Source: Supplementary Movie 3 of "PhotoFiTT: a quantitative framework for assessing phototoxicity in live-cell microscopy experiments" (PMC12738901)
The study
The authors build an assay and image analysis pipeline that uses label-free brightfield imaging of adherent mammalian cells to measure how cells respond to illumination, using cell rounding and division, cell size and overall activity as readouts.

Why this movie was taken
It shows example cells behind the rounding measurements. Chinese hamster ovary (CHO) cells were held at the G2/M interface with the CDK1 inhibitor RO-3306 for 16-18 h, given 385 nm (near-UV) light, then washed free of the drug and filmed. Four brightfield panels, left to right: 0, 0.6, 6 and 60 J/cm2 (exposures of 0 s, 100 ms, 1 s and 10 s). No fluorescent marker is shown. Images were taken every 4 min for 8 h; the printed clock (read as hours:minutes) runs 00:00 to 08:00. The plot under each panel appears to be detected cell rounding over time (min), with green shading advancing as the movie plays. Coloured arrows point out individual cells. The scale bar length is not stated.

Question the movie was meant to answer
Does near-UV dose affect the rounding and division of synchronised cells after release, and if so how?

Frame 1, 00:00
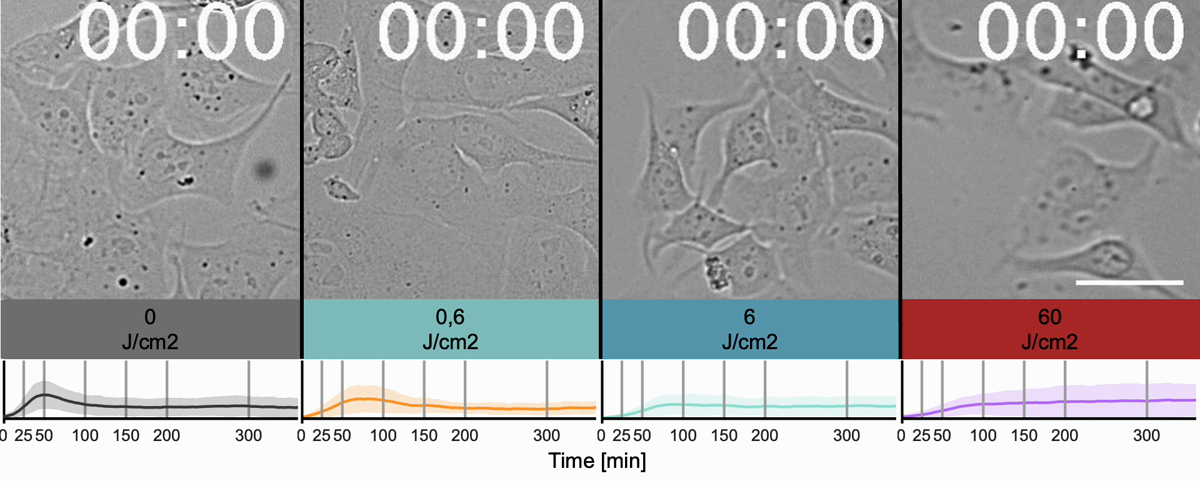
These CHO cells are poised at the end of G2, with replicated DNA and probably abundant cyclin B, but with CDK1 held inactive by RO-3306 until the washout. Once the drug leaves, CDK1 normally switches on quickly. Chromosomes condense, the nuclear envelope breaks down, focal adhesions are dismantled, and a contractile actomyosin cortex with rising internal pressure pulls the cell into a sphere that gives the spindle room. Daughters respread after cytokinesis, so a healthy synchronised population should round and flatten again in a wave.

The cells have already received their near-UV dose, so the experiment asks whether damage blocks or delays that wave. 385 nm light is known to excite endogenous chromophores such as flavins and generate reactive oxygen species. The resulting oxidative and DNA damage can engage the G2 checkpoint, which also restrains CDK1.

At this moment nearly all cells are still in interphase: they are spread thin on the substrate, and the unirradiated cells keep dark nucleoli, which would disperse in mitosis. Even at 60 J/cm2 the cells remain attached and extended, so the dose has caused no immediate collapse. A few compact, granular bodies at 0.6 and 6 J/cm2 are probably dying cells or debris, and cannot yet be attributed to light.

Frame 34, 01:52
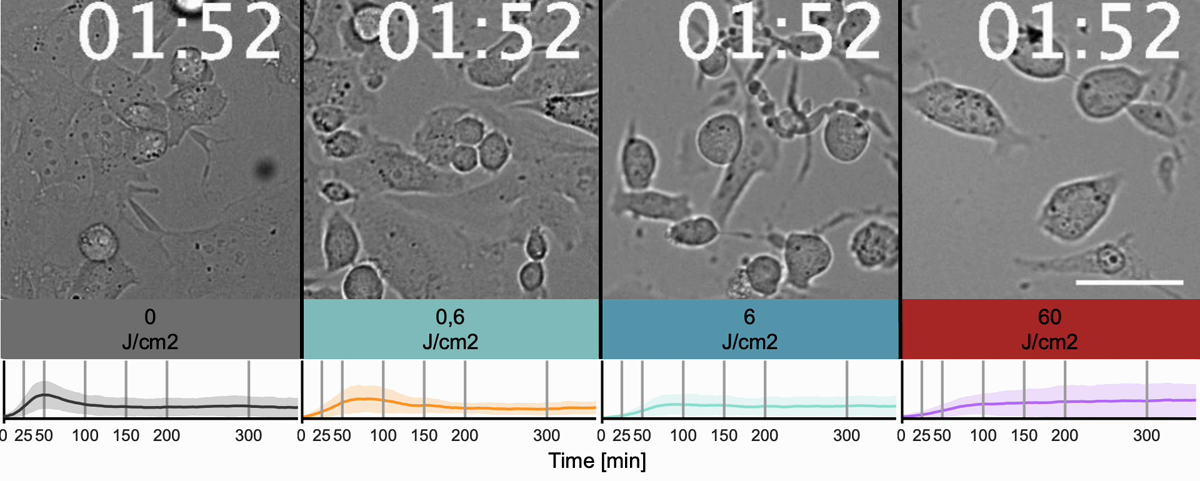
The unirradiated cells have probably largely passed through mitosis. Two compact cells pressed together along a straight border look like daughters flattening again, and the population rounding trace peaks near 50 min and has fallen by now. One cell is still spherical, but a flat cell is tucked against its edge, so it is as likely to be a daughter that respreads more slowly as a cell that entered mitosis late. CDK1 was presumably reactivated soon after washout, then shut off as cyclin B was degraded, letting adhesions rebuild.

At 0.6 J/cm2 cells also appear to divide: small paired bodies resemble recent daughters. The trace peaks later and more broadly, consistent with delayed entry or longer mitosis. One cluster of three small rounded bodies against a granular cell could be abnormal division, overlapping divisions or blebbing.

At 6 J/cm2 several large cells are round without a furrow, near beaded strands that suggest fragmenting processes. At 60 J/cm2 most cells have shrunk into ovoids, some with tapered tails. This looks more like damage-driven retraction than mitotic rounding, so the slowly rising trace need not mean division.

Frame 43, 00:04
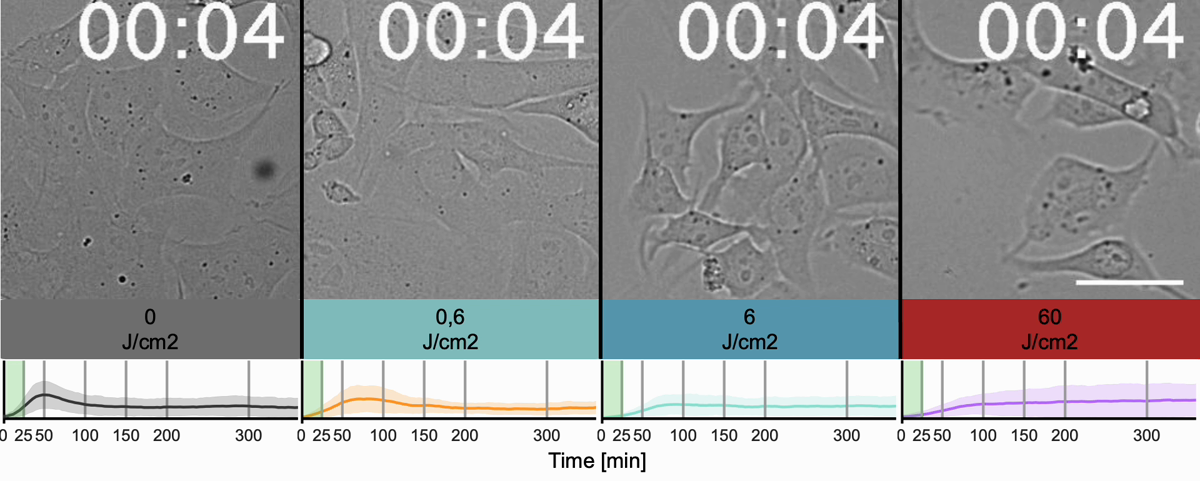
The cells have not respread; the movie has returned to 4 min after release and now highlights the first 25 min. This is the lag before the rounding wave. CDK1 is probably only starting to recover as RO-3306 leaves, and cells must still get through prophase before they let go of the substrate. Cells at all doses are mostly flat and adherent, several irradiated ones with intact nuclei, and all the traces sit near baseline. The unirradiated trace climbs most clearly by 25 min, while those at 6 and 60 J/cm2 barely rise.

This baseline strengthens the earlier reading. At 6 J/cm2 the angular, spread cells have no beaded strands, so those formed later, probably as retracting processes broke up. The 60 J/cm2 ovoids likewise came from spread cells, so they contracted gradually. At 0.6 J/cm2 the paired bodies and three-body cluster are absent, which fits later division without proving it. Wider gaps at the higher doses could mean early retraction or just sparser fields.

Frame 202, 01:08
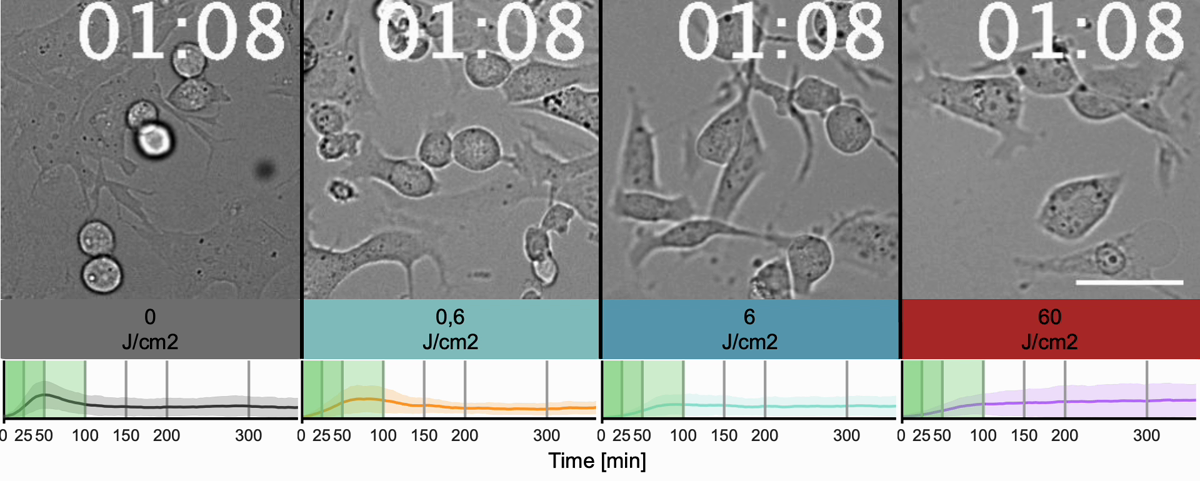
The unirradiated cells now complete the mitotic wave. Three round up in turn, the first already pulling in by 12 min, then cleave and are paired daughters by 56 min. They shed their adhesions quickly, leaving thin retraction fibres, and go from first contraction to furrow in roughly 24-36 min. One daughter is already putting out protrusions at 68 min, which fits CDK1 falling after anaphase and adhesions rebuilding.

At 0.6 J/cm2 contraction starts almost as early, from 8-12 min, but it is slower and passes through tailed, pear-shaped stages. The first cell takes about 36 min to reach a furrow, at 44 min, and a second cleaves at 60 min after some 48 min; both give two daughters. A third breaks into a chain of several unequal bodies at 68 min, probably an abnormal cleavage, while another stays spherical. So this dose seems to stretch the passage into and through mitosis rather than block entry.

At 6 J/cm2 cells narrow around persistent tails and some become nearly round, but none visibly cleaves, so entry, adhesion release or mitotic progress may be impaired.

At 60 J/cm2 one cell shrinks steadily, while another raises a large, pale bubble at about 52 min as its nucleus abruptly becomes smaller and more sharply bounded. That suggests membrane or osmotic failure, supporting injury rather than mitosis.

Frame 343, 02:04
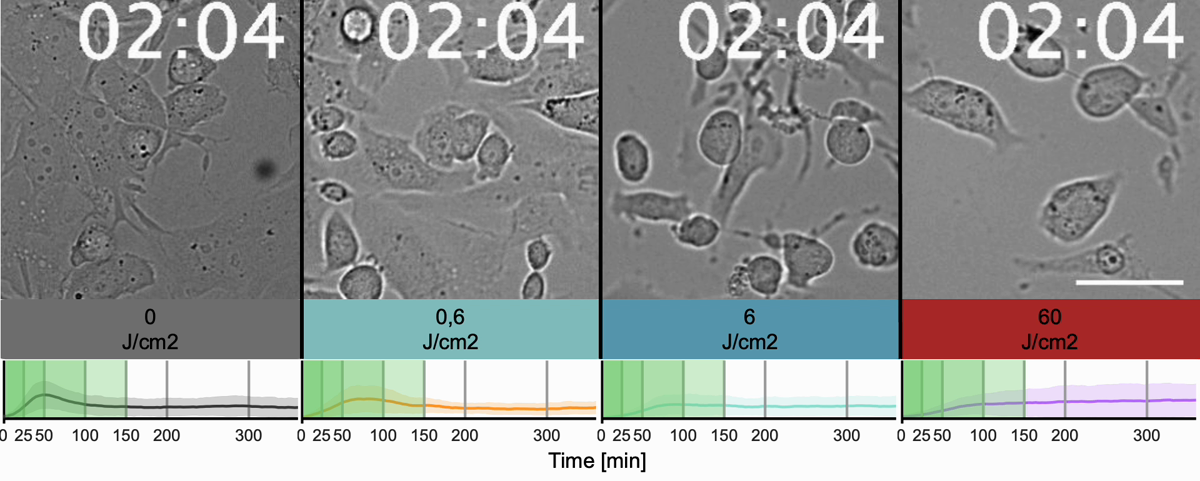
The cell at 0.6 J/cm2 that stayed spherical until about 92 min now divides abnormally. By 96 min it has cleaved into three lobes, and by 100-104 min they are three separate rounded bodies, which favours a tripolar division for the earlier cluster. Between 116 and 120 min two of them become a single body with no border between them, probably through furrow regression, which would leave a binucleate cell. Extra spindle poles could come from centrioles separating during a prolonged mitosis, which is known in CHO cells; in RPE1 cells G2 arrest itself gave little sign of this (PMC5474744). One cell cannot show that light caused it. Its smaller neighbours, daughters of the division at 60 min, respread, so this dose still permits mitotic exit. The small pair I called recent daughters came from the chain of bodies that appeared at 68 min: one part flattened, while the pair stayed compact, so it may be slow or failed products.

Unirradiated daughters have mostly flattened. At 6 J/cm2 thin processes break into beads by 112 min and more cells contract without furrows, suggesting cytoskeletal collapse in some. At 60 J/cm2 some cells contract further, but none divides.

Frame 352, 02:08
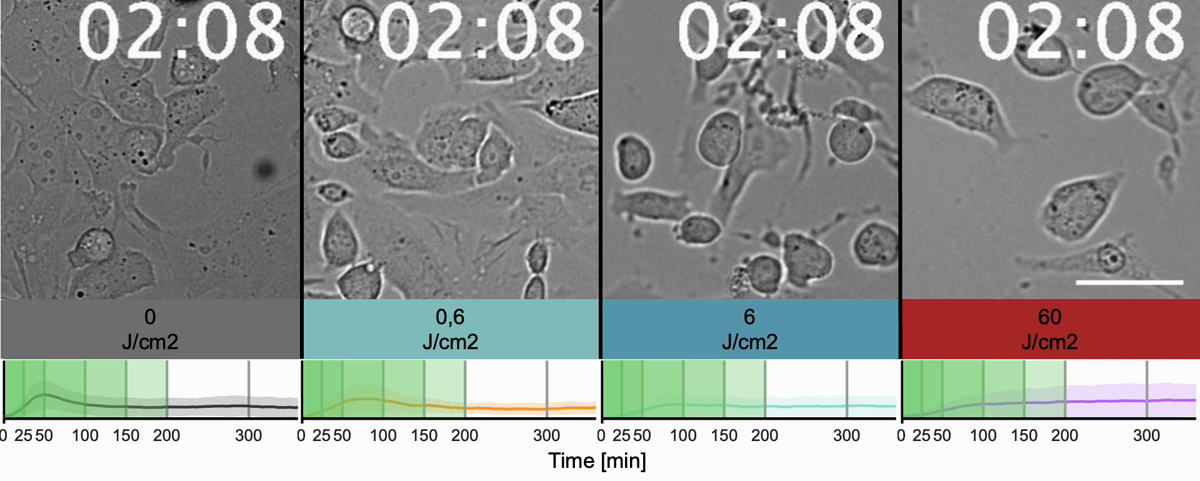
The abnormal division at 0.6 J/cm2 is moving into mitotic exit. Its products respread within these 4 min: the smaller one goes from an oval to an angular, flattened cell with a nucleolus-like ring inside, so its nucleus has probably reformed. The mass made from the two merged lobes flattens against its neighbour, a daughter of the division at 60 min, until the border with that neighbour is hard to see. No border returns between the merged lobes, which fits furrow regression, though no nuclei are resolved to show that the mass is binucleate. Respreading implies that CDK1 activity has fallen and adhesions are rebuilding, so faulty cleavage did not stop this cell from exiting mitosis.

Among unirradiated cells, the daughters that still look thick are slow respreaders from the early wave; none is a new mitotic entrant.

At 6 J/cm2, one rounded cell loses its scalloped outline. Blebs probably retracted as cortical actomyosin reassembled, which suggests it is still alive despite not cleaving. At 60 J/cm2 the cells barely change. Over the newly highlighted 150–200 min, their rounding trace stays raised while the 0 and 0.6 J/cm2 traces have fallen from their peaks, consistent with persistent contraction rather than transient mitosis.

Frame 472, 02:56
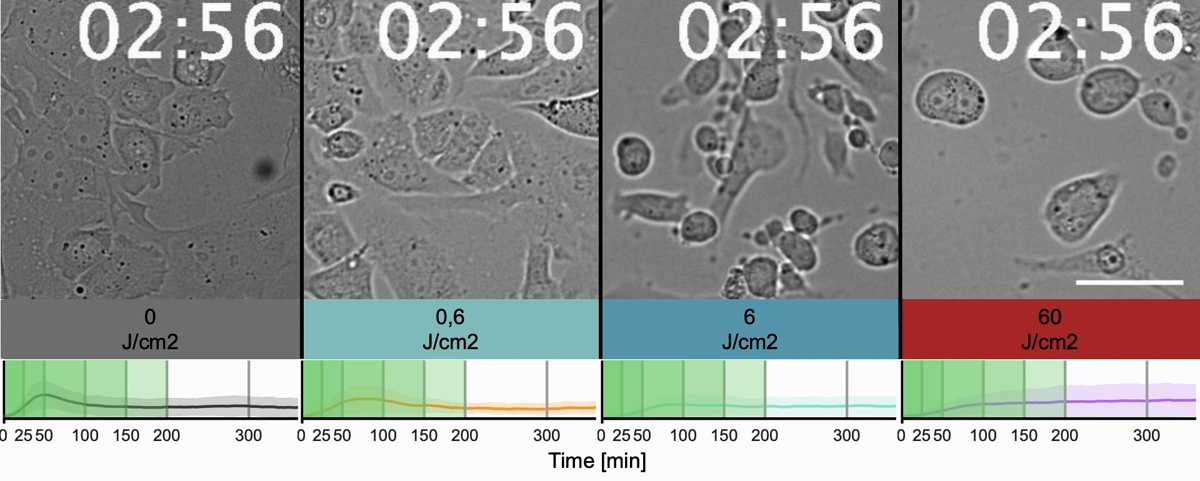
At 6 J/cm2 prolonged rounding now ends in chaotic cleavage. Two large cells that had been smooth and nearly round for over an hour, with no nucleus resolved, split from about 140-148 min into several unequal bodies. A third pinches off a lobe from about 152-160 min and has divided into at least three parts by 172-176 min. Apoptotic blebbing could look similar at first, but some products soon regain adhesion: one star-shaped body flattens into an angular, elongated cell between 148 and 176 min. Mitotic exit with a multipolar or badly organised spindle therefore fits better, together with small fragments that may die. In RPE1 cells strong blue light is known to prolong mitosis (PMC10620154), so a light-induced mitotic delay is plausible here.

At 0.6 J/cm2, a distinct border by 168-176 min separates the merged product from the neighbouring daughter. With the smaller product, that makes three adjoining flat cells, but only two come from the three-lobed cell, so furrow regression still fits. One of the compact pair also widens late, so it is probably a viable daughter spreading slowly rather than a fragment.

The remaining unirradiated daughters flatten. At 60 J/cm2, one tapered cell loses its tail and becomes a granular ovoid over about 30 min, yet it keeps two nuclear outlines with nucleoli. It is therefore rounding in interphase, by adhesion loss rather than mitosis.

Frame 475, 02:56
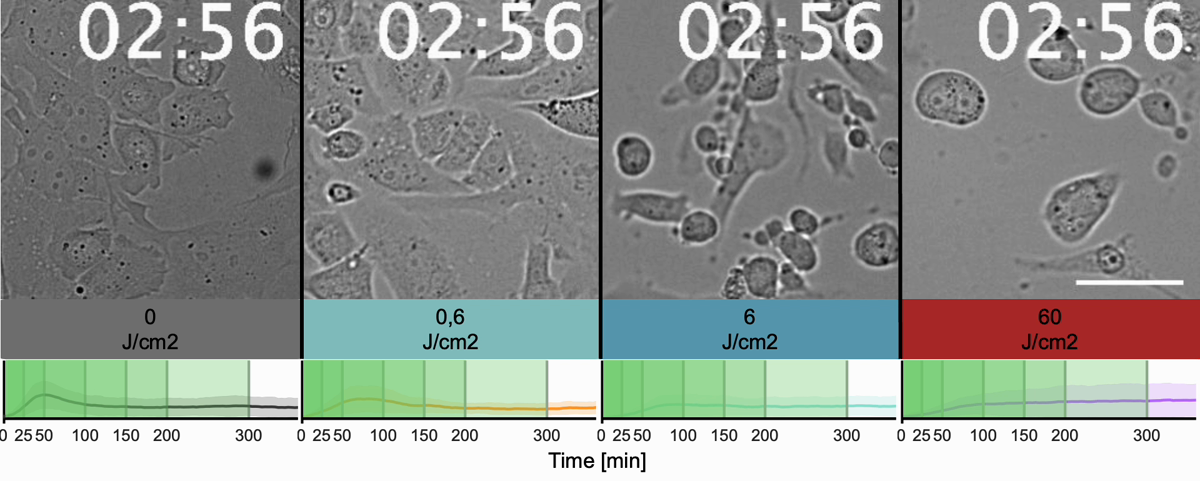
The cells do not change here, because the movie pauses at 176 min and only the highlighted part of the rounding traces moves on, to 200–300 min. In that window the unirradiated and 0.6 J/cm2 populations stay low, as expected if most cells have left mitosis and entered G1. The unirradiated trace does lift very slightly after about 250 min, far short of a second wave. A CHO cycle usually takes well over 5 h, so another mitosis would not be due yet.

At 60 J/cm2 the trace holds a raised plateau, which fits cells that contract and never respread. One of these cells still shows a compact, sharply bounded nucleus with a dark, nucleolus-like body in thin, drawn-out cytoplasm. An intact nucleus argues against mitosis, and its small size suggests shrinkage in a dying cell.

At 6 J/cm2 the trace runs level with the unirradiated one. What sets this dose apart is the earlier rise: it comes later, reaches only about half the unirradiated peak and hardly falls afterwards, as if fewer cells round synchronously and fewer recover. This field holds more rounded cells than that level suggests, so it may be unrepresentative, or the detector may miss irregular and fragmented cells.

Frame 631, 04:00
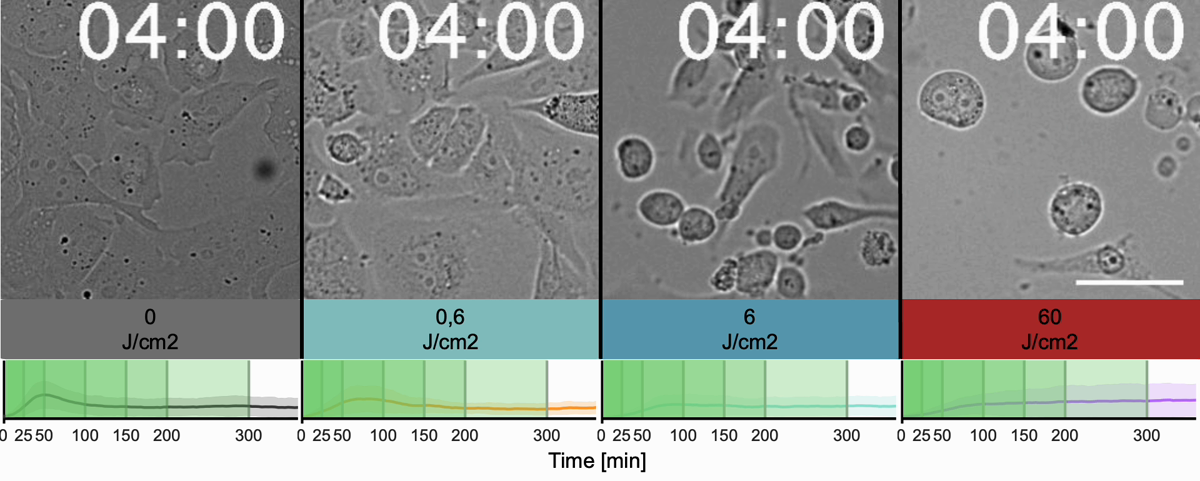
At 60 J/cm2, another cell finishes letting go of the substrate. The tapered cell draws in its point and becomes rounded by 208-216 min, then stays uncleaved through 240 min. A static snapshot would resemble mitosis, but this slow pull-in fits residual actomyosin tension acting on failing adhesions. A smaller round cell turns pale and grainy at 240 min, probably losing membrane integrity. The cell with the shrunken nucleus does not move at all and is probably dead.

At 6 J/cm2, fates diverge. One round cell becomes mottled by about 192-196 min, suggesting death. But products of the chaotic cleavages keep attaching: the third cell has broken up further by 184-188 min, and one of its bodies draws out into a spindle-shaped cell by 196–204 min, while products of the other two spread or elongate. The cells evidently left mitosis alive, though small round fragments remain. Another elongated cell rounds between 228 and 240 min, perhaps late mitotic entry or detachment.

At 0 and 0.6 J/cm2, most cells keep flattening, and nucleoli are visible in some, consistent with G1. The compact pair at 0.6 J/cm2 has now spread, so both were viable daughters. A few compact, granular cells at the edge of that field have been so since the first frame and did not come from these divisions.

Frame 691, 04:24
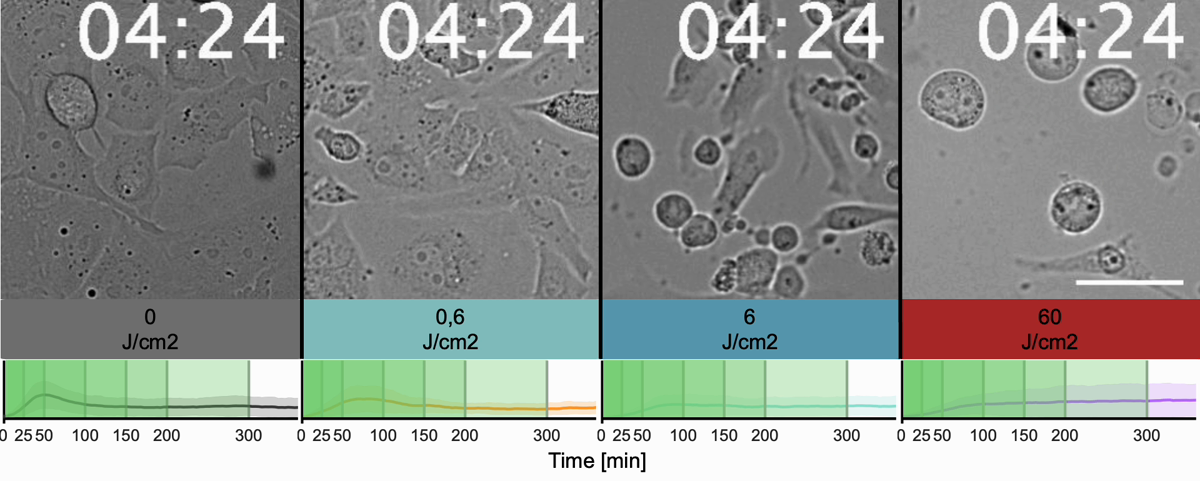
An unirradiated cell now rounds up fast enough to suggest a late mitotic entry. It is flat at 248 min, thickening into an oval at 252 min and sharply bounded by 260 min, with thin tethers, probably retraction fibres, still running to the substrate or its neighbour. No nucleus or nucleolus stands out inside, which fits mitosis, but no furrow shows yet. A daughter dividing again is unlikely this soon, so it is probably a straggler that was earlier in the cycle at washout or slow to restore CDK1 activity.

At 0.6 J/cm2, two of the granular cells that have been compact since the start gain some grip. Both become angular or draw out points, so they are living cells with weak adhesion rather than debris. Because they were compact from the first frame, they say little about recovery from mitosis.

At 6 J/cm2, a small, narrow product of the chaotic cleavages contracts into a sphere, so attachment after such a division need not last. At 60 J/cm2, the pale, grainy cell fades to a faint outline, supporting membrane failure, while its neighbours stay round and uncleaved.

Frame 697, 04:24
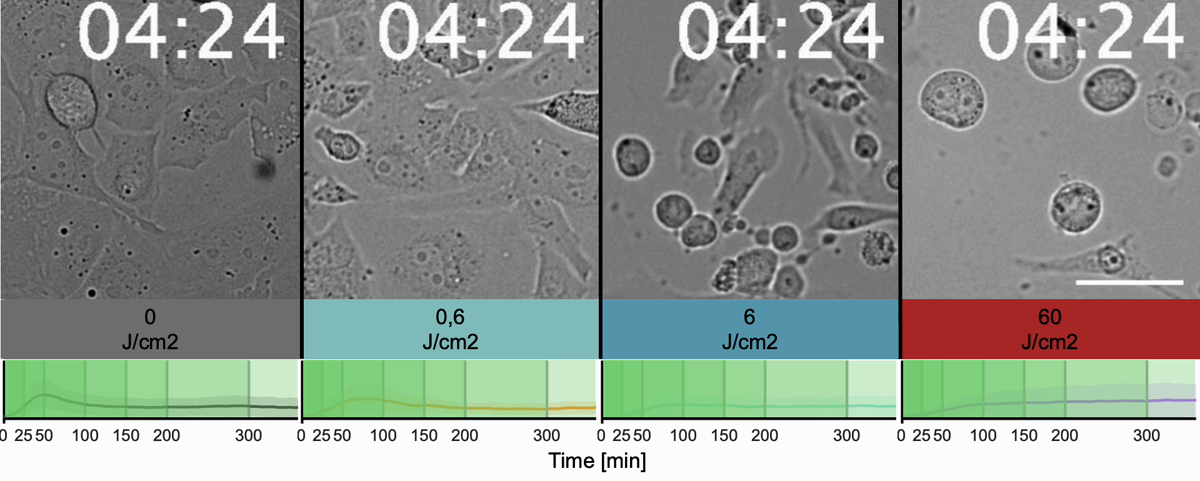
The cells do not change here: the movie is paused at 264 min while the highlight moves to the last stretch of the rounding traces, from 300 min to their end at about 360 min. The late-rounding unirradiated cell therefore still has no visible furrow, and its mitosis remains unconfirmed.

The unirradiated population stays low and drifts slightly down in this window, so such late rounders are probably isolated stragglers, with most cells still in interphase. At 0.6 J/cm2 the trace edges up slightly, too little to call a second mitotic wave; a few late entrants or loosening cells could explain it.

At 60 J/cm2 rounding holds its raised plateau rather than falling. Cells leaving mitosis would respread, so this supports lasting adhesion loss, although the broad band suggests that the response varies between fields or replicates. The 6 J/cm2 trace stays level with the unirradiated one, which sits oddly with the many round cells in this field and cannot by itself be read as recovery.

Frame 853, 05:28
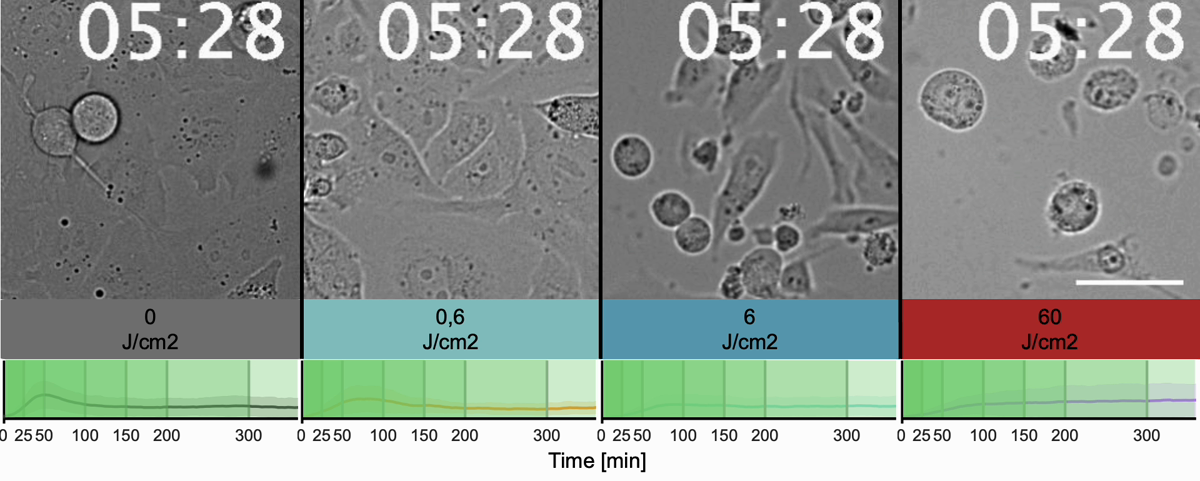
The unirradiated late rounder becomes a smooth sphere by 276 min but stays uncleaved through 328 min. CHO mitosis usually lasts well under an hour, so if this is mitosis it is slow, probably held by the spindle checkpoint; a non-mitotic rounder is also possible. A second cell beside it contracts between about 308 and 328 min, leaving long tethers that are probably retraction fibres. It is a neighbour rather than a daughter, because the sphere keeps its size.

At 0.6 J/cm2 the adjoining flat cells, including both products of the three-lobed division, stay spread with visible nucleoli, as in interphase. The granular cells that were compact from the start round up again by 328 min, so their grip on the substrate comes and goes.

At 6 J/cm2 the small sphere left by a chaotic cleavage shrivels into a dark, irregular body by 284 min, suggesting that this product dies, while spread neighbours survive. At 60 J/cm2 a long-smooth round cell turns mottled and ragged between 284 and 300 min. After hours of gradual contraction, such an abrupt change suggests loss of membrane and cortical integrity, not division.

